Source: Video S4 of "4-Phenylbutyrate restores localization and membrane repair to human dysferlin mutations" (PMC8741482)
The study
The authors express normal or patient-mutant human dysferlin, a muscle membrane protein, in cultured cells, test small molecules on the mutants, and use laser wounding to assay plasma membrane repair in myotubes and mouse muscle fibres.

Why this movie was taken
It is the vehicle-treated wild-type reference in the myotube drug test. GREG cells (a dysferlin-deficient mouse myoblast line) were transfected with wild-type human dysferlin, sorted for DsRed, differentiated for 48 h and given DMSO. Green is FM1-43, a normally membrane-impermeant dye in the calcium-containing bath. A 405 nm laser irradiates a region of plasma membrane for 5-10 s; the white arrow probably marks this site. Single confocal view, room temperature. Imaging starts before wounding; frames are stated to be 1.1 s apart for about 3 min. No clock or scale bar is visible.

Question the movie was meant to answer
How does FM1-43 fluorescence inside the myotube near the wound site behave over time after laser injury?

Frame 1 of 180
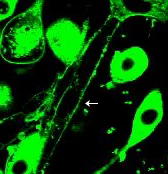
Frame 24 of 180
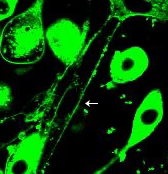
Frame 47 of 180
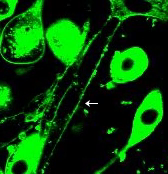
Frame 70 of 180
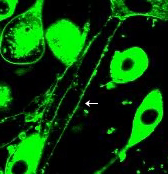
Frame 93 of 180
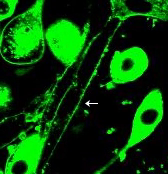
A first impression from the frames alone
Membrane bleached by the pulse refills within seconds, its middle at least as fast as its ends, with no dye entering the cytoplasm. Seen: the edge nearly vanishes along one stretch at frame 11, is largely back by frame 16 and fully back by about frame 24, and the cytoplasm behind stays dark. Known: FM1-43 binds membranes reversibly, so it can be resupplied from the bath as well as by lateral diffusion. Inference: the even refilling fits bath exchange. The drop could then serve as an in-movie control that the beam hit the membrane, separating a delivered pulse from an actual tear. A cell scored as repaired from a flat cytoplasmic trace could be one that was never torn.

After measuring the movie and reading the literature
Bleached membrane stretch refills evenly without visible dye entry
In this one normal-dysferlin reference movie the wounding laser bleached a stretch of the muscle cell's edge, which refilled over roughly 15 seconds without visible dye entry, so the movie alone cannot tell a very fast repair from a membrane that was never torn.

The tests that would settle this finding, a calcium signal, a second impermeant dye, dye washout and several stretch lengths, are not available in these movies. What follows is one stretch in one cell, compared with five other movies.

In the assay a 405 nm laser hits a myotube edge bathed in FM1-43, and dye inside the cell is read as failure to reseal. What the pulse visibly does here is bleach. At frame 11 about 13 px of edge, some 20 px beyond the arrow, drops to 0.30 of its earlier brightness, while edge further down stays at 0.99. No pre-pulse step comes close (80 versus at most 7 grey levels). By frame 16 it is at 0.76, by frame 24 at 0.96. The cytoplasm behind it stays at background, 2.2 to 2.0, although the display clips faint signal. The observation is confirmed.

A gap fed from its neighbours fills from the ends and broadens. Here the width holds while the area falls more than threefold, and the middle recovers faster than the ends. Uniform exchange fits far better than along-edge diffusion (RSS 1.9 versus 12.8). Bath exchange is therefore the best inference. But uniform exchange does not predict a faster middle either; extra dye there biases the fit, and one fit allows diffusion up to 1 px2 per frame. Supply from membrane above and below the plane is untested.

In the other movies, dimming at frame 11 exceeds pre-pulse steps in 5 of 5, but is a clear edge dip in only three (mmc6, 7, 8). All five then show dye in the cytoplasm, including wild-type and drug-treated cells. Among the four clear dips, depth does not track entry: mmc7 bleaches to 0.09 and floods, the main movie to 0.15 with no entry, mmc6 and mmc8 to about 0.75 with modest entry. The bleach thus shows that the beam arrived, not that the membrane tore. A membrane torn and sealed during the pulse would look the same.

Evidence against a wider claim is direct: the paper's wild-type DMSO means do rise, to about 13-20 (Figs 4B, S9, S10), so this flat cell is not typical. The slow rise of the stretch to 1.4 could be a wound response, but other parts of the edge do nearly the same.

The paper neither discusses nor plots the bleach; Fig 4A's frames skip it. FM4-64 recovery in seconds with dye in the bath is already published (PMC6281678). What remains is a modest caution for this one cell: an independent sign of rupture is needed before a dark cytoplasm is scored as repair.

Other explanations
1. Diffusion along the edge as main cause (5%). For: seconds are plausible for a membrane dye (established knowledge). Against: constant width, faster middle, fits.
2. Diffusion from membrane above and below the focal plane (about 15%). For: looks even along the edge; a single plane cannot see it; D up to 1 px2 per frame is not excluded in one fit. Against: at the tighter limit (about 0.1) the bleached band would have to be only 2-3 px tall (inference). Untested.
3. Membrane added or dye affinity raised by injury (10% as main cause, about 40% as contributor). For: faster middle, rise to 1.4, overshoot at the site in mmc6, mmc7, mmc8. Against: other stretches of this edge brighten nearly as much.
4. Focus jump, drift or encoding (<2%). Against: local dip, far edge 0.99-1.02, null check, no duplicated frames.
5. For the dark cytoplasm: bleach without tear (about 40%) versus torn and sealed before frame 11 or entry below display threshold (about 60%). Not separable here.

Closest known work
Nearest: PMC6281678 (opened by keyword): FRAP of FM4-64 in 3T3 membranes with dye in the bath; half recovery time 4+/-1.6 s without the extra laser; dye exchange between bilayer and medium listed as a possible contributor; an 810 nm laser raises dye-membrane association only if free dye is present. Same: FM-dye bleach, recovery in seconds, role of bath dye. Differs: FM4-64, fibroblasts, 37 C, no wounding assay; no middle-versus-end analysis in passages read. Left as new: the profile measurement in one wounding movie, and the point that a bleach shows beam delivery but not a tear.
PMC7409186 (opened by keyword): 820 nm ablation of human myotubes in FM1-43; controls reseal in about 80 s with uptake; no bleach passage found.
PMC7432481 (opened by keyword): FM1-43 laser injury of myoblasts; dye entry taken as sign of disruption; no bleach passage found.
PMC3362551 (not opened; title and opening only): laser repair assay does not predict dystrophic outcome.

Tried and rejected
Ends-first recovery: absent. First diffusion solver ran at its stability limit and reflecting ends in a check were unfair to diffusion; a check replaces both, though its D-only best fit is at the grid bound (30). Hidden-pause test: the 10->11 change outside the wound resembles only 1-3 frames of normal change, so a 5-10 s pause is not confirmed. First mmc8 and mmc3 edge traces missed the site, redone in checks. The search for the largest deficit in a check had no null; added in a check. My earlier statement of a plain 5 of 5 repeat is narrowed. Late overshoot as a wound mark: not unique. A cytoplasm strip in a check rose by up to 43 grey levels (mean 4.7), against my reading, but it overlaps the moving far membrane and is not usable. Myofibre movies and mmc4 not opened (limit of five). Search for FM1-43 desorption FRAP found no direct match.

